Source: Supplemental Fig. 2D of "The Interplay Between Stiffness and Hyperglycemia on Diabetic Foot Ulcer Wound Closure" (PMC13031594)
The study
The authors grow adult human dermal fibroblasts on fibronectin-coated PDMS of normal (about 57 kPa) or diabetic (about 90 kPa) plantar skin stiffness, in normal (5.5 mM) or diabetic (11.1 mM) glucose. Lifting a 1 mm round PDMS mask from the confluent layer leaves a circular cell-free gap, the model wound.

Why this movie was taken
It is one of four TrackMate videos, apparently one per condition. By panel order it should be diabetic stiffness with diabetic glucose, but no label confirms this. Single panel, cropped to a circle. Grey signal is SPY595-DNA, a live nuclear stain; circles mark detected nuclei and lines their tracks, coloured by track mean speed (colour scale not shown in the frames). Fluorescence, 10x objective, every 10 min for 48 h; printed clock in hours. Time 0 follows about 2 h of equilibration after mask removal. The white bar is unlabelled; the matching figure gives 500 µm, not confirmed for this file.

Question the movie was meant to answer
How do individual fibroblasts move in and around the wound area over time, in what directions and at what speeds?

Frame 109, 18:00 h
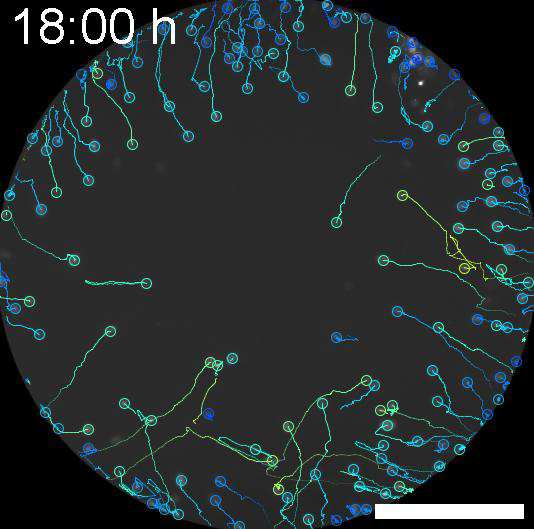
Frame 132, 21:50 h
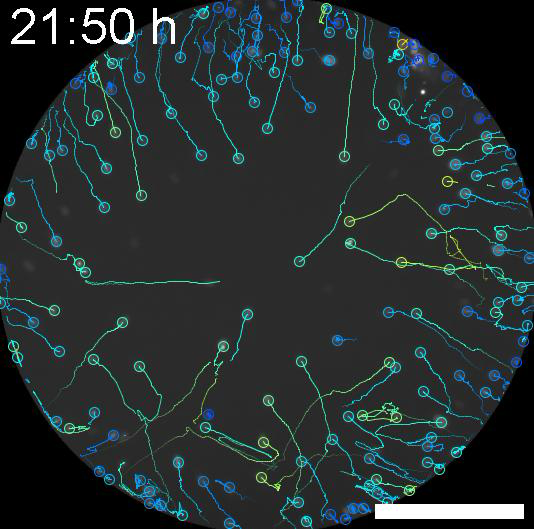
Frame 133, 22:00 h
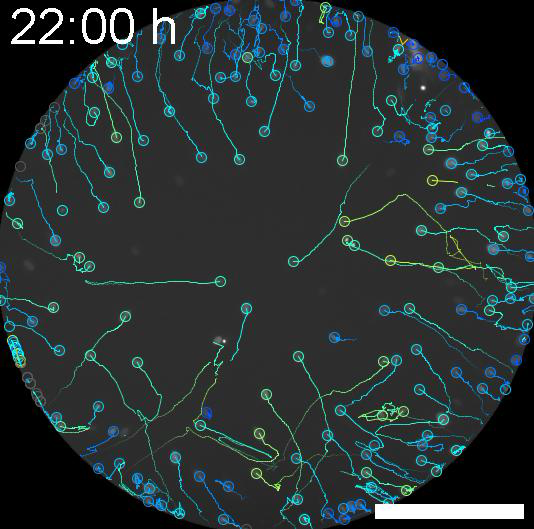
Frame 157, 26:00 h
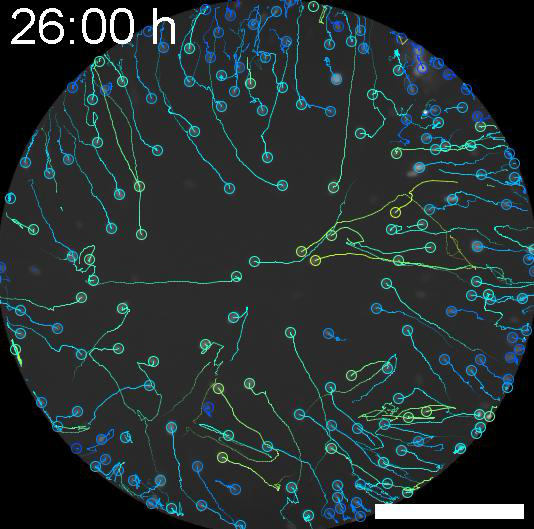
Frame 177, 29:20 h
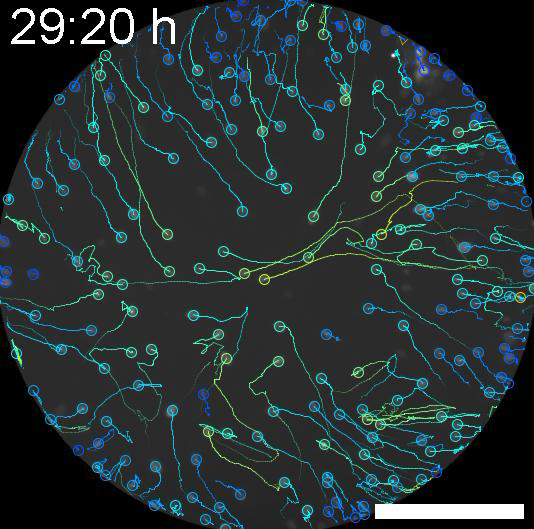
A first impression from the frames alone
Sister fibroblasts separate after mitosis, take different routes, then meet again at the centre and run side by side. Seen: the fast right-hand migrant divides by about 12:30 h. One daughter runs inward on an upper arc. The other turns rimward, reverses and comes in on a lower path. Following both circles through the sheets (16:20, 18:00, 21:50, 24:40, 26:00 h), they appear to be the two 'right-hand leaders' that become close neighbours at the centre by about 26:00 h and travel leftward together until about 32:00 h. The notes treated the leaders and the daughters as separate stories. Inference: sisters may inherit similar motility and cue preference, or the converging stream geometry may simply funnel both to one place. Their similar colour is not independent evidence, because TrackMate may code a split track with one mean speed.

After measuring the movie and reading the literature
Sister fibroblasts part, then meet again mid-wound
Two daughters of one dividing skin fibroblast moved far apart in the model wound, came back close together, crawled side by side for about ten hours and parted again, but 7 other sister pairs that moved as far apart did not reunite, so this looks like shared routes or chance rather than a bond between sisters.

What the first reader saw is real, as one event. A fast fibroblast from the right rounds up and divides at 12:30 h, with condensed and then separating chromatin plain to see. The upper daughter goes up and inward, then turns down-left. The lower one follows briefly, runs back toward the rim, turns and comes in on a lower path. Independent linking reproduced the hand-read positions without a swap through frame 220. The sisters go from 9 px apart to 100 px at 17:10 h, then stay below 26 px for almost ten unbroken hours (24:30-34:10 h), for much of that time heading the same way. They part when the lower one reverses.

The test that kinship would need came out against it. Of 8 sister pairs in four movies that passed 85 px apart and could be followed on, 1 reunited and 7 did not; 0 of 4 did so in the other three movies. Unrelated migratory pairs at the same distance reunite too: 1 of 151 at matched times, 1 of 44 in the inner wound, 2 of 106 pair-times over a wider range. Eight tries would give one reunion by chance about 5-17% of the time, and this one was chosen after it was seen.

The better reading is that each sister joined a route already used by an unrelated cell, and the two routes converge. The upper lay within 6 px of a pioneer's earlier path in frames 136-172, the lower within 4.5 px of another cell's in 112-142, and a third cell later took the pioneer's route. The support is limited: overlap beats rotated paths clearly only for that third cell (0/33 rotations as high; 1/33 for the lower sister, 3/33 for the upper). Nor is it a general rule: 18 other migrating inner cells were on earlier routes a median 11% of the time. The cue itself, whether cell bodies, contacts or matrix, is untested because only nuclei are visible.

The reader's other idea, shared motility, has partial support. In 12 likely divisions in this movie sisters differed in speed by 0.31 px/frame against 0.57 for neighbours, and the gap remains without the focal pair (p=0.0016). Three of 12 pairs did not fit, sisters start closer together than neighbours, and similar speed does not explain a meeting. It agrees with published sister heritability in cancer lines.

The paper does not analyse divisions or sisters. It does describe collision guidance and leaders in this condition. This is a sound anecdote with a probably ordinary cause.

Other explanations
1) Inherited similar motility (about 15% as main cause; plausible contributor). For: in 12 likely divisions of this one movie, sister speeds differed by 0.31 px/frame against 0.57 for unrelated cells starting within 60 px (resampling p below 0.001; 0.34 against 0.57, p=0.0016 without the focal pair); 9 of 12 pairs were closer than their median neighbour. Against: 3 of 12 pairs were not closer; sisters start much nearer each other than neighbours do, so shared position is not removed; the test covers speed, not routes or heading; and similar speed does not explain a meeting, since 7 of 8 separated pairs did not reunite. 2) Sister recognition or attraction (about 3%). For: only 3 pairs in this movie moved together this closely (over 70 px in 40 frames, mean separation below 20 px), and 2 of 3 are sister pairs, although the second (285/45) had never gone beyond 38 px beforehand. Against: 1 of 8. 3) Chance meeting in a generally inward flow (about 20%): chance rate 5-17% as above; not separable from route joining with one event. 4) Tracker identity swap (below 2% for frames 76-220): excluded by checks. Ring colour is no evidence of kinship, as the reader said.

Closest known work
Nearest opened: PMC7211847 (passages read): motility is strongly heritable between sisters in cancer lines, with a warning that transient cytoplasmic similarity or signals between close sisters inflate it. Same: sister speed similarity. Differs: cancer lines, no wound, no reunion in the passages read. PMC13031594 (opened, source): collisions and leaders redirect fibroblasts in this assay; no sisters. Abstract only: PMC5702049 (intestinal organoid sisters stay neighbours 70% or separate 30%), PMC10198726 (neural crest leaders remodel fibronectin into a scaffold for followers), PMC9413677 (similarity of paired sisters). What is left as new: one documented separation and reunion of sister fibroblasts in a wound gap, not found in five searches.

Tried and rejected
Colour-based ring detection and a follower built on it stuck to trails and were replaced after a test on known positions. Automatic division lists include some non-mitotic births; main-movie candidates to frame 211 were checked by eye, and in the other movies only the four far-separating pairs were: three look mitotic, 465/378 is unclear. A near-synchronous second division of both sisters (frames 240 and 235) was dropped: the upper is plausible, the lower is not trusted because of the probable identity change near frame 223. A general rule that cells follow earlier routes was tested and not supported (median 0.11 in 18 cells). Not run: a sister against neighbour test of heading, and any test of physical cue or matrix.

